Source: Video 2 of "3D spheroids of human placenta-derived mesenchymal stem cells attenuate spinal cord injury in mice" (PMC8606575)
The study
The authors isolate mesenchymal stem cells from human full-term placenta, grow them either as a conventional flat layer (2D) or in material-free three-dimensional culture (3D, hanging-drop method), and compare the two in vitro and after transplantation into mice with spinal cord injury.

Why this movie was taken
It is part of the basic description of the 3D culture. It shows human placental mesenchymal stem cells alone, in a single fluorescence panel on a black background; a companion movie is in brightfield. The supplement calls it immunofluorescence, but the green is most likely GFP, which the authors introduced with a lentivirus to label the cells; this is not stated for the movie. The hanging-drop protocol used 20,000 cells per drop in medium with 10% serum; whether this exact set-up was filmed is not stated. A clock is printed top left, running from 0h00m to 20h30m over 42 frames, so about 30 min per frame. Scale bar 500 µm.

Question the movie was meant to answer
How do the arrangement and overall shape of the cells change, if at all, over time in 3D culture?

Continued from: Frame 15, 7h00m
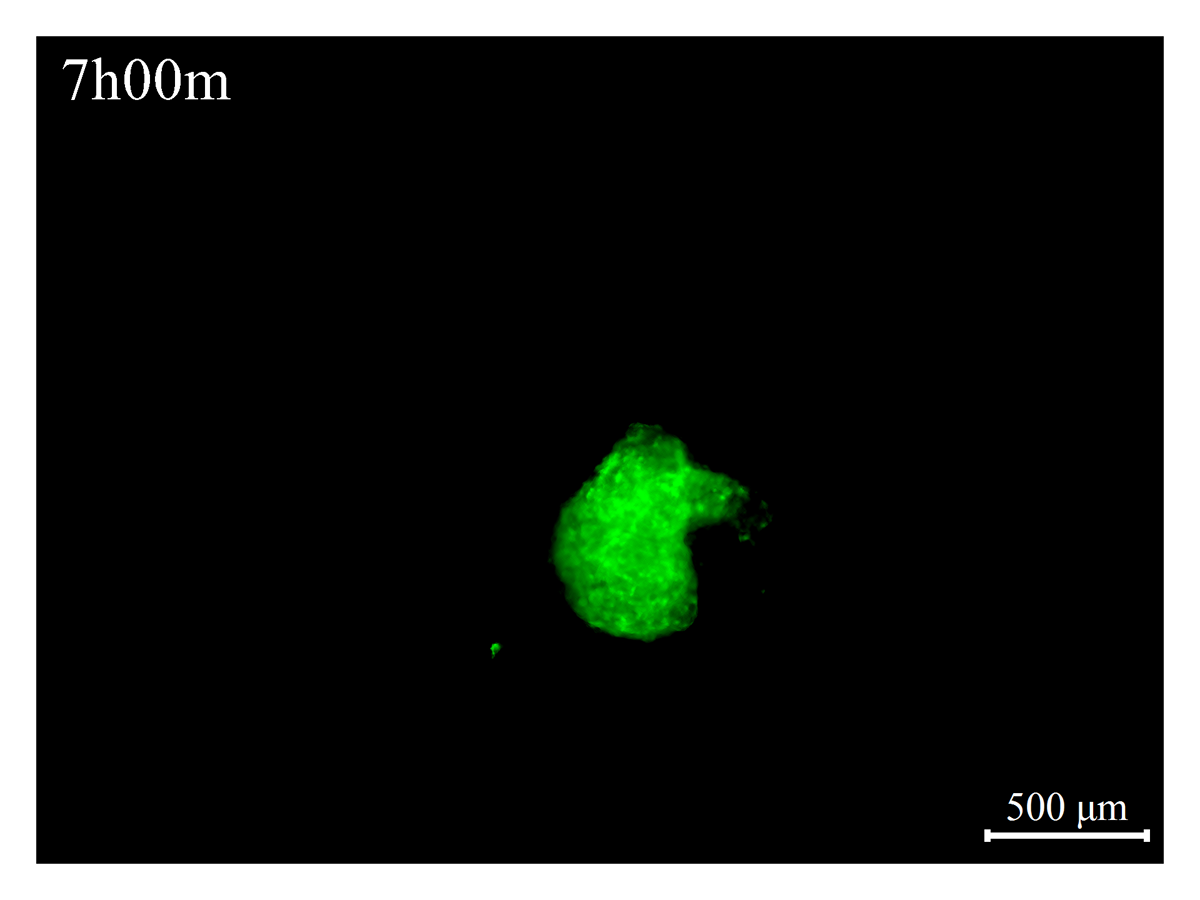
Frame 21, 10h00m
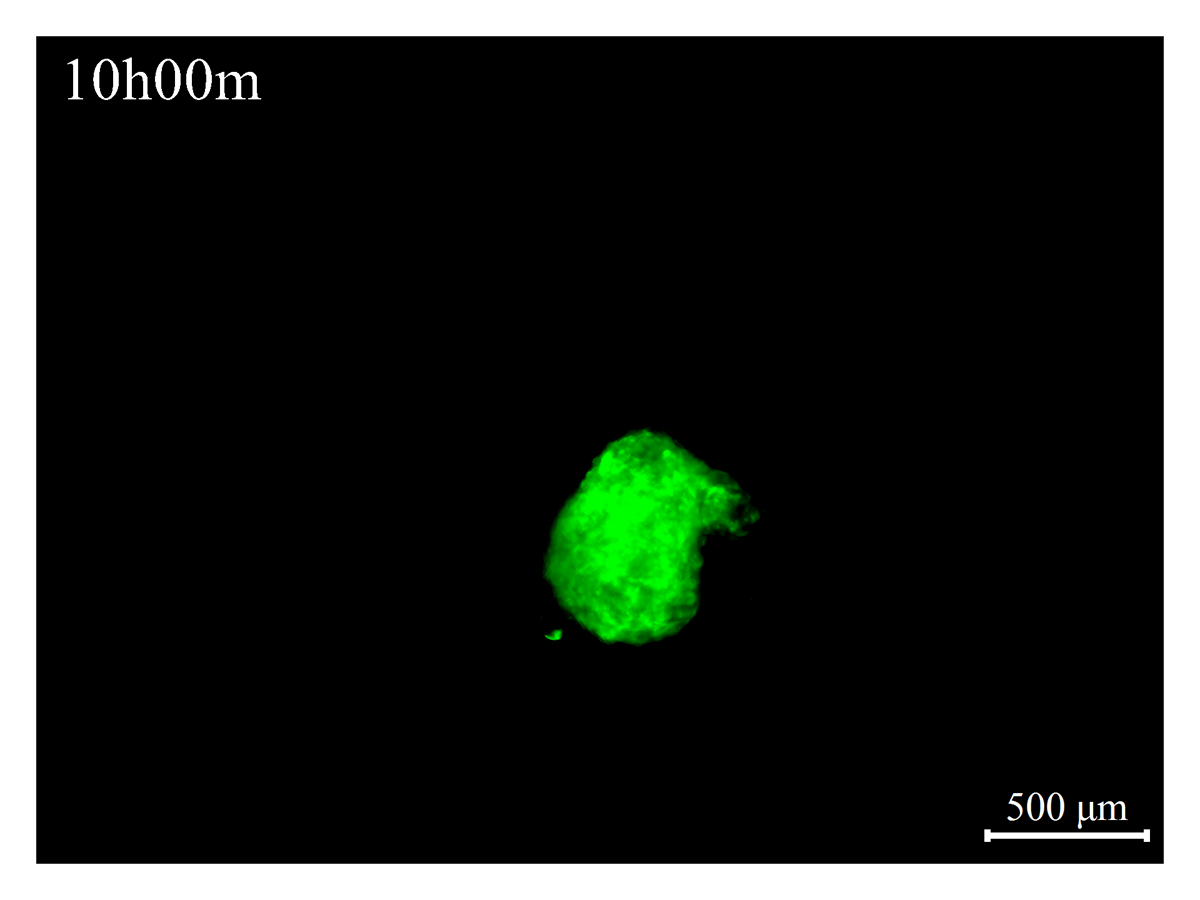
The aggregate rounds up by filling its hollows, not by shrinking. The labelled outgrowth reaches only about 180 µm past the notch, down from roughly 265 µm. The companion brightfield movie, which also shows the unlabelled cells, places most of this change in the notch, which fills with tissue, while the outgrowth's true tip draws in only a little. The labelled cells at that tip come to look continuous with the rest by about 8h00m, but they were already part of the same tissue; they have moved or become more visible within it rather than newly joining. By 8h30m the cleft between stalk and upper lobe has become a smooth slope, and the small upper bump later blends into a dome. Filling hollows and flattening bumps fits adhesion and cortical tension driving cell rearrangement.

The body stays about 660 µm long but widens, and the brightfield silhouette grows by roughly 4%, so the early phase of shrinkage has ended.

The outlying labelled cell approaches the aggregate, its gap falling from about 250 to 50 µm, quickly at first and then slowly. It marks one edge of a rounded clump about 100 µm across, whose near side now lies only a few tens of micrometres from the aggregate. Settling, rolling or a fine tether could explain the approach; contact is not yet visible.

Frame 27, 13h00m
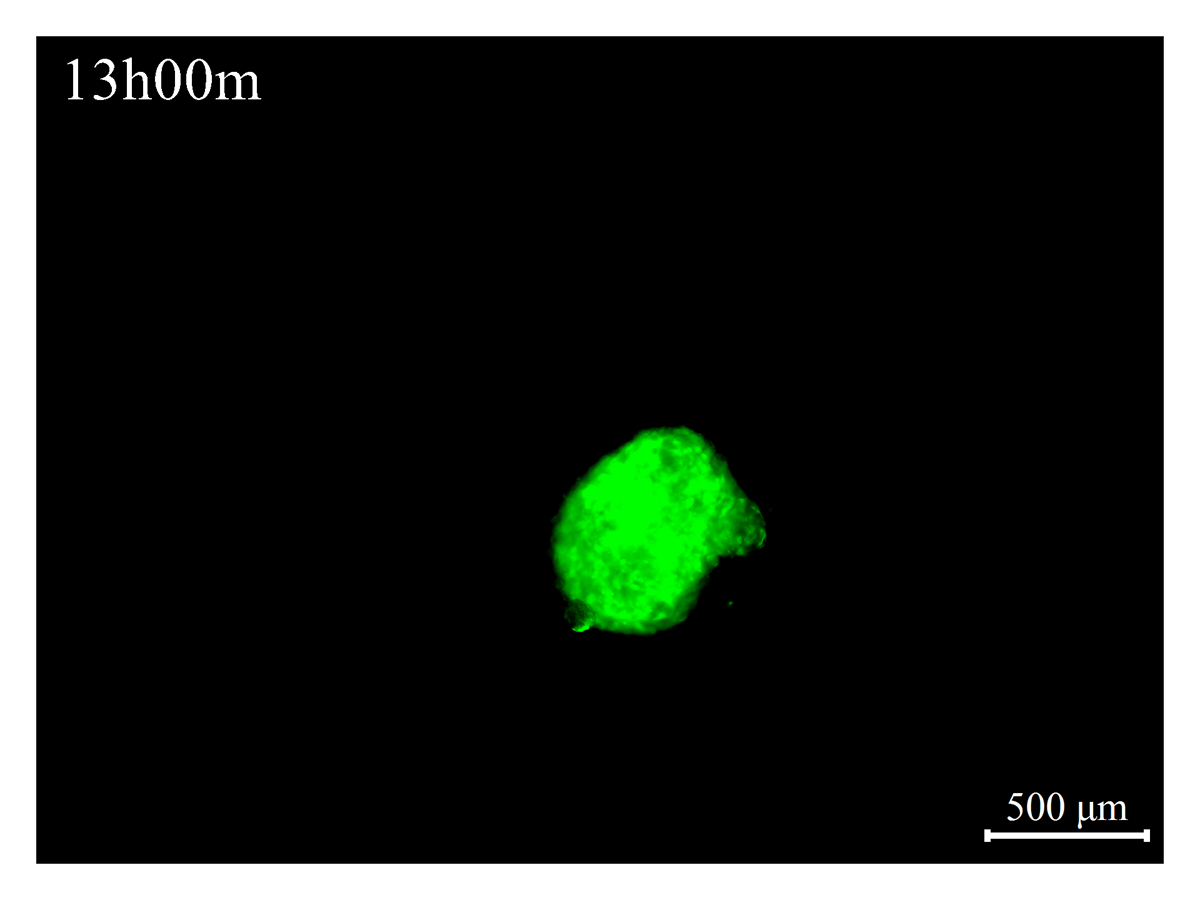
The aggregate keeps turning its projection into a blunt shoulder, still without shrinkage. The outgrowth reaches about 150 µm past the notch, down from roughly 180 µm, and the labelled cells at its end now trace a rounded cap. The companion brightfield movie shows that this end was already smooth, so the change is a redistribution of labelled cells within a continuous surface. The notch opens as the lower lobe's inner margin slopes away from it. Adhesion and cortical tension could drive this, but the upper end also leans about 80 µm towards the outgrowth while the lower end barely shifts, so tilting or bending may contribute.

The outlying clump meets the aggregate: its dim cells reach the lower flank by about 11h30m, an hour before its bright edge does, and the clump then stays there. Its slow final approach fits tethering or cell traction, but adhesion is unproven. The bright edge is only the labelled part of a rounded clump about 100 µm across. A speck near the notch is likewise a labelled cell in a clump of similar size that brightfield shows waiting there. Both become clearer with an abrupt overall brightening at 11h30m, so neither is new.

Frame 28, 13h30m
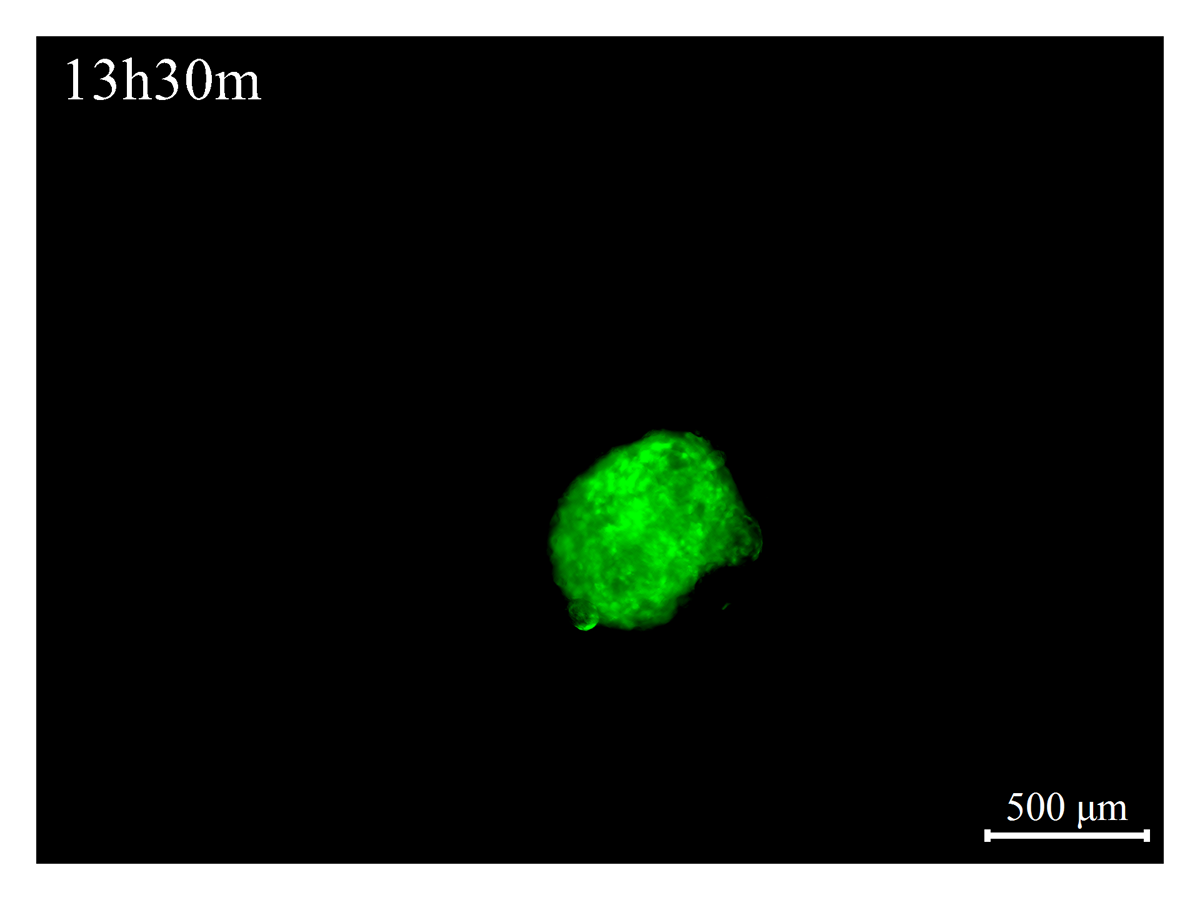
The aggregate continues to reshape slowly, with the clearest change at its lower lobe. The lobe's inner margin draws in by about 40 µm near its end, and the notch beneath the outgrowth broadens into a shallower curve. Dimming could erode a faint edge, but the opposite flank does not retreat and the upper shoulder fills slightly outward. Cells pulling on their neighbours could produce this redistribution. So could a small turn, since the outgrowth's tip also shifts slightly downward. The body's height falls only about 3%, too little to show compaction.

The outlying body stays against the lower flank and now appears as a rounded unit about 90 µm across, still distinct from the main mass. Persistent contact fits early adhesion, but its cells have not visibly merged with the aggregate. The core dims abruptly and its mottled texture returns, too fast for GFP loss across the whole mass; exposure or focus is more likely, so this does not indicate loosening or death.

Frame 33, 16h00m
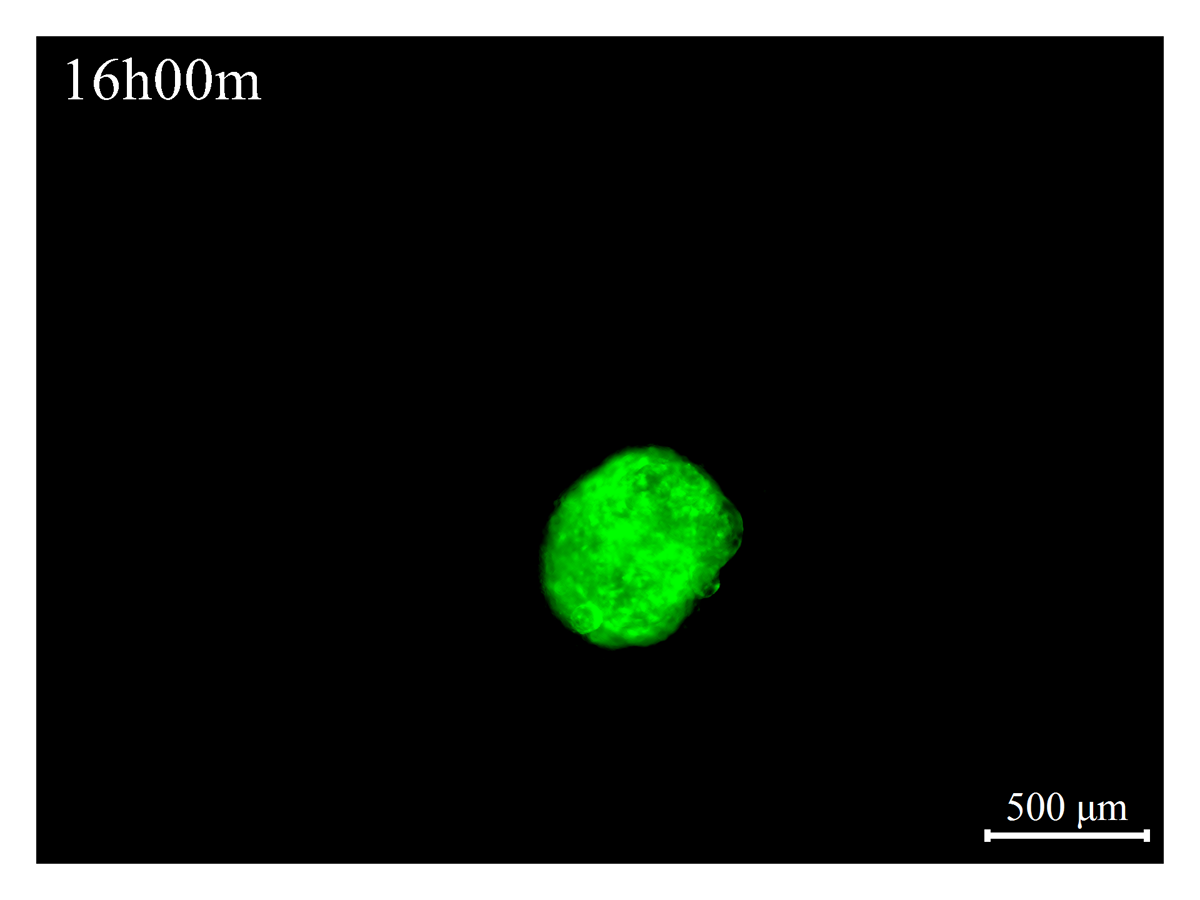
The aggregate becomes a compact oval, mostly by absorbing its remaining outgrowth. The tip first swings upward, reversing its earlier dip. The hollow above it then fills until it merges smoothly with the upper dome. The notch below also shallows, leaving the shoulder roughly 80 µm proud of it. Width falls about 5% while height hardly changes, making the two nearly equal at about 625 µm, but the oval lies diagonally: it is about 650 µm along its longest axis and 545 µm across its shortest, so it is not a circle. The labelled area does not clearly fall, so this is smoothing and rounding rather than shrinkage. Adhesion and cortical tension probably drive cells into the hollows, although the early swing suggests some tilting.

The outlying body, previously at the lower flank, now lies entirely within the aggregate's outline. It barely moves while the main mass's margin advances about 60 µm past it, so it may be overlapped rather than engulfed. Its round rim remains visible, and its cells have not visibly mixed in.

The speck near the notch reaches the margin by 15h30m as the bright edge of a rounded body. The companion brightfield movie shows that body as a clump about 90 µm across, mostly without detectable GFP, now tucked partly under or into the margin, so the aggregate still collects stragglers.

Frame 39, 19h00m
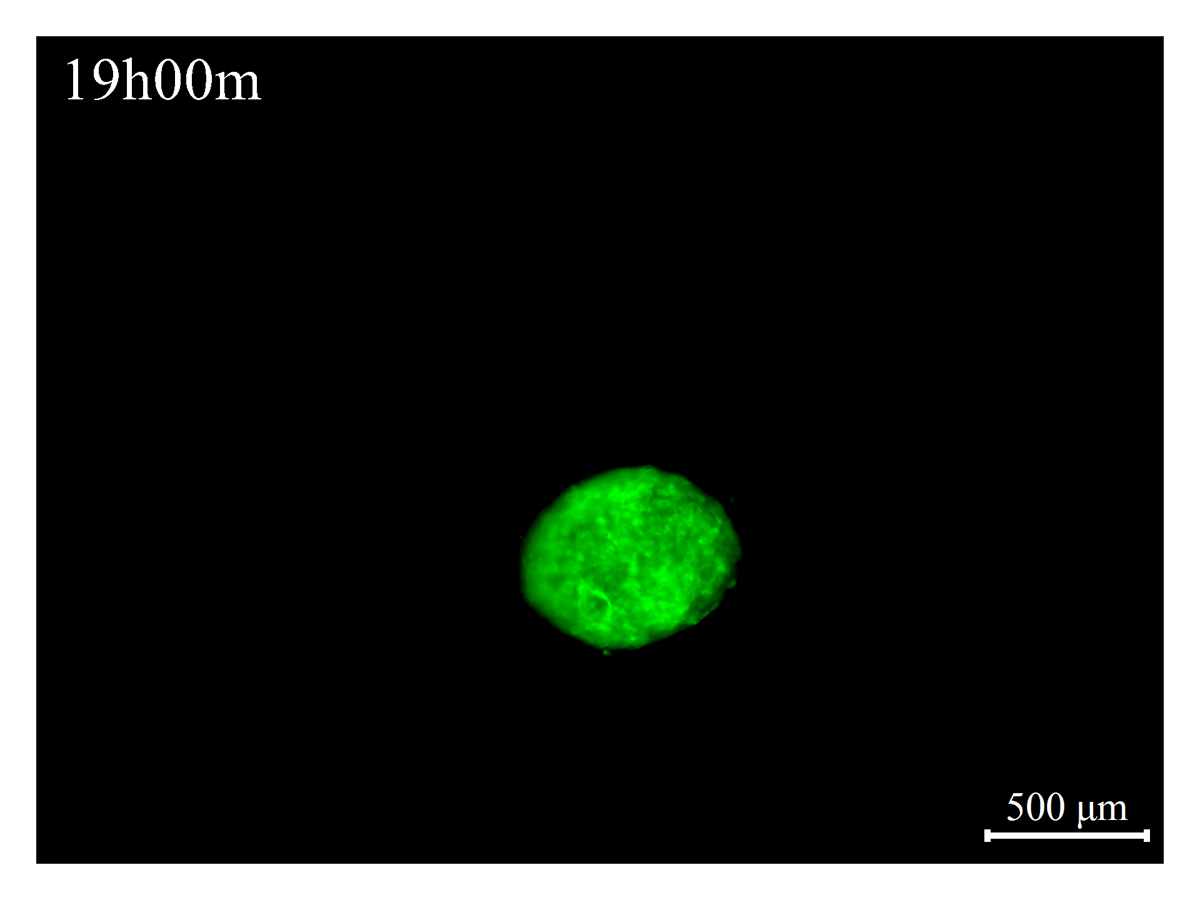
The aggregate becomes smoothly convex by filling its last hollow, while it stays an oval and turns its long axis rather than rounding further. The notch fills gradually, the shoulder disappears into the flank, and the straggler beside the notch flattens into the margin by about 17h30m. Adhesion and cortical tension favour this loss of exposed surface. Meanwhile the upper margin drops and the convex flank advances, while the other two sides hold, so width rises about 8% to roughly 680 µm and height falls to about 585 µm. Most of this reflects the long axis swinging from diagonal towards horizontal: its length grows only from about 650 to 680 µm, and the shortest width stays near 545 µm. Area rises slightly, so cells are not being lost or packed visibly tighter.

The overlapped body shifts roughly 60 µm towards the aggregate's centre but does not swing round with the long axis, so simple in-plane turning of a rigid mass is unlikely; cell redistribution or out-of-plane tilt fits better. Its round rim becomes teardrop-shaped and less complete. That deformation favours mechanical coupling to its neighbours, and perhaps early integration, though focus may contribute and mixing is not shown. A few specks remain outside. The companion brightfield movie shows many more small clumps and rounded cells there without detectable GFP, so not every cell has been taken up.

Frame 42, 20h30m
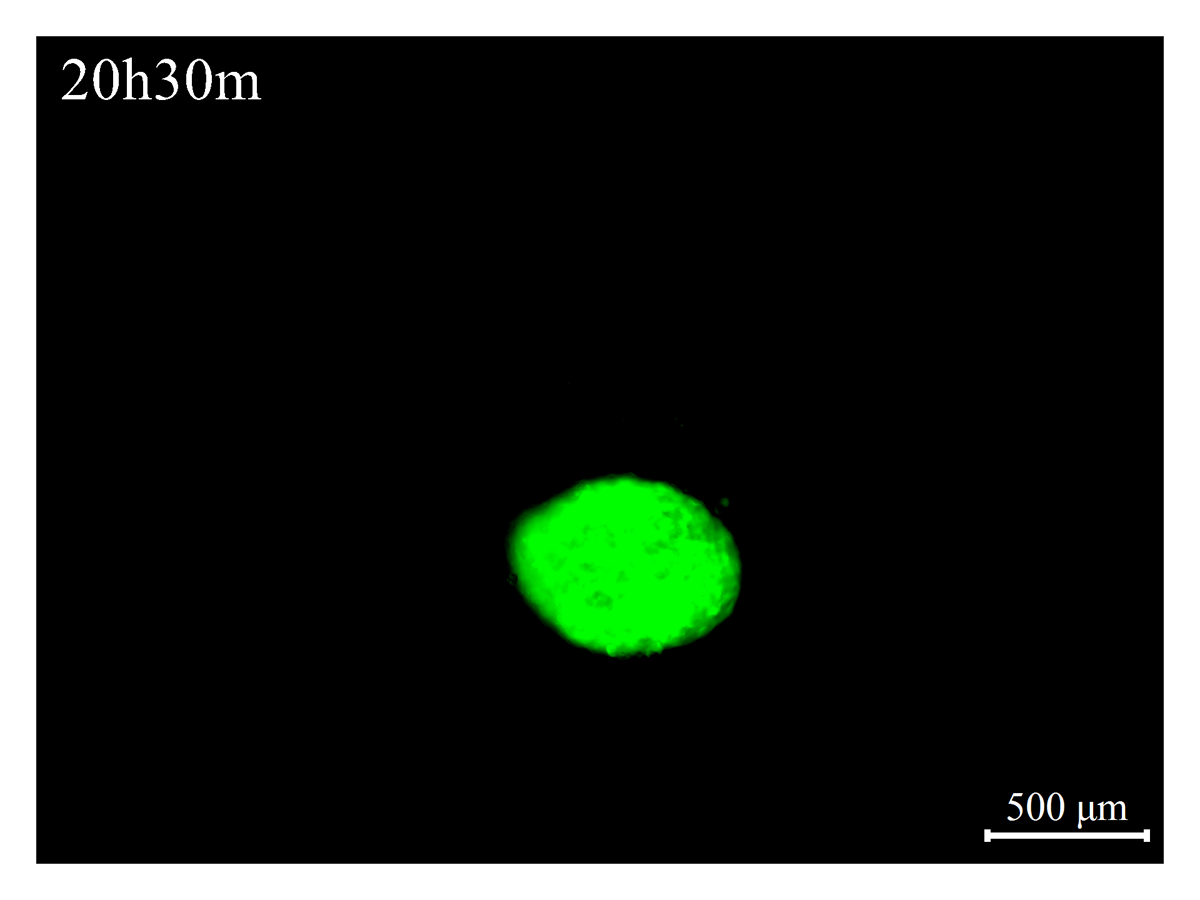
The aggregate ends as one continuous but still pliable oval, keeping its closed outline while its edges shift locally. The flank below the overlapped body flattens inward, the opposite lower flank rounds outward and a blunt shoulder forms at the upper left, as the oval lengthens. The overlapped body barely moves, which argues against simple in-plane rotation; cell rearrangement under adhesion and cortical tension, or out-of-plane tilt, fits better.

That body's rim fades by 20h00m, leaving mainly a dim patch. This is compatible with closer integration, though focus could hide the rim. A small speck below meets the lower margin by 20h00m, while another remains outside. The abrupt final brightening saturates the signal and exaggerates the outer edge, so it shows neither denser packing nor more GFP; the companion brightfield movie nevertheless confirms the lengthened outline and the shoulder.

Across the movie, cells rearranged from an irregular mass with an arm and gap into a smooth oval, roughly 730 by 550 µm. Cohesion and smoothing are clear. Brightfield also shows compaction in about the first seven hours, followed by a slow gain of about 12% in silhouette area, which flattening and the uptake of outlying clumps could both explain. A true sphere and the proposed actomyosin forces are not demonstrated.

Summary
Placental mesenchymal stem cells without a stiff substrate hold on to one another. In other mesenchymal stem cell aggregates, integrin-matrix links and then cadherins join the cells, and blocking Rho/ROCK contractility disturbs spheroid formation (PMC11954588). At 0h00m the cells already form a cohesive mass with a curved arm around a gap. By 0h30m the arm has broadened and merged with the mass, so fast that passive folding or settling probably helped. The internal pocket narrows by 1h30m and is covered by 3h00m, while the mass compacts until about 7h00m. Slower reshaping follows: the stalk becomes a tapered outgrowth by 7h00m and a blunt shoulder by 13h00m. An outlying clump about 100 µm across, itself rounding up, reaches the aggregate by about 11h30m. The aggregate is a diagonal oval with one remaining notch at 16h00m, loses that hollow by 19h00m and ends as a smooth, longer oval at 20h30m. GFP, the likely label, shows only some of the cells: the companion brightfield movie of the same aggregate shows that the stalk's end, the outlying clumps and the surrounding single cells are mostly without detectable signal. Adhesion and tension are inferred.

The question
Yes, the arrangement and overall shape change: an irregular aggregate with an arm and gap becomes one continuous, smoothly convex oval of about 730 by 550 µm. The movie answers this clearly for the outline of labelled tissue. Compare 0h00m with 1h30m for the folding, 7h00m with 13h30m for absorption of the projection, and 20h30m for the final form. It answers only partly for the cells' arrangement, because individual cells cannot be followed, depth is not resolved and many cells are dark. Initial assembly from single cells was missed, and a true sphere is not reached. Compaction is hardly visible in GFP, whose brightness jumps; it is seen in the companion brightfield movie. One aggregate was filmed, without a 2D comparison.

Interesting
1. The aggregate seems to change size in two phases. In brightfield its silhouette loses about a tenth of its area from 1h30m to 7h00m while passing a third less light, then regains about 12% by the end. Early packing or thickening, then flattening and uptake of clumps, would explain this. I am fairly sure of the two phases, less of the exact sizes, which depend on where the edge is drawn, and not of the cause. Light-sheet imaging of volume and nuclear density would separate these.

2. The arm folds in within half an hour, whereas the remaining projection takes many hours to disappear, mostly by its notch filling rather than its tip retracting. This suggests fast passive movement followed by slow, cell-driven rearrangement. The difference in speed is clear, but the mechanism is a guess. Beads to track fluid flow, with blebbistatin or cadherin blockade, would test it.

3. The outlying clump compacts on its own, then keeps a distinct rim for hours after contact, deforms by 19h00m and loses its rim by 20h00m. It may be slowly fusing with the aggregate, or merely overlapped and out of focus. My confidence in fusion is low, although mesenchymal spheroids do fuse in other work, more slowly than epithelial ones (PMC7387529). Pairing aggregates with different labels and imaging them in 3D would show whether their cells mix.

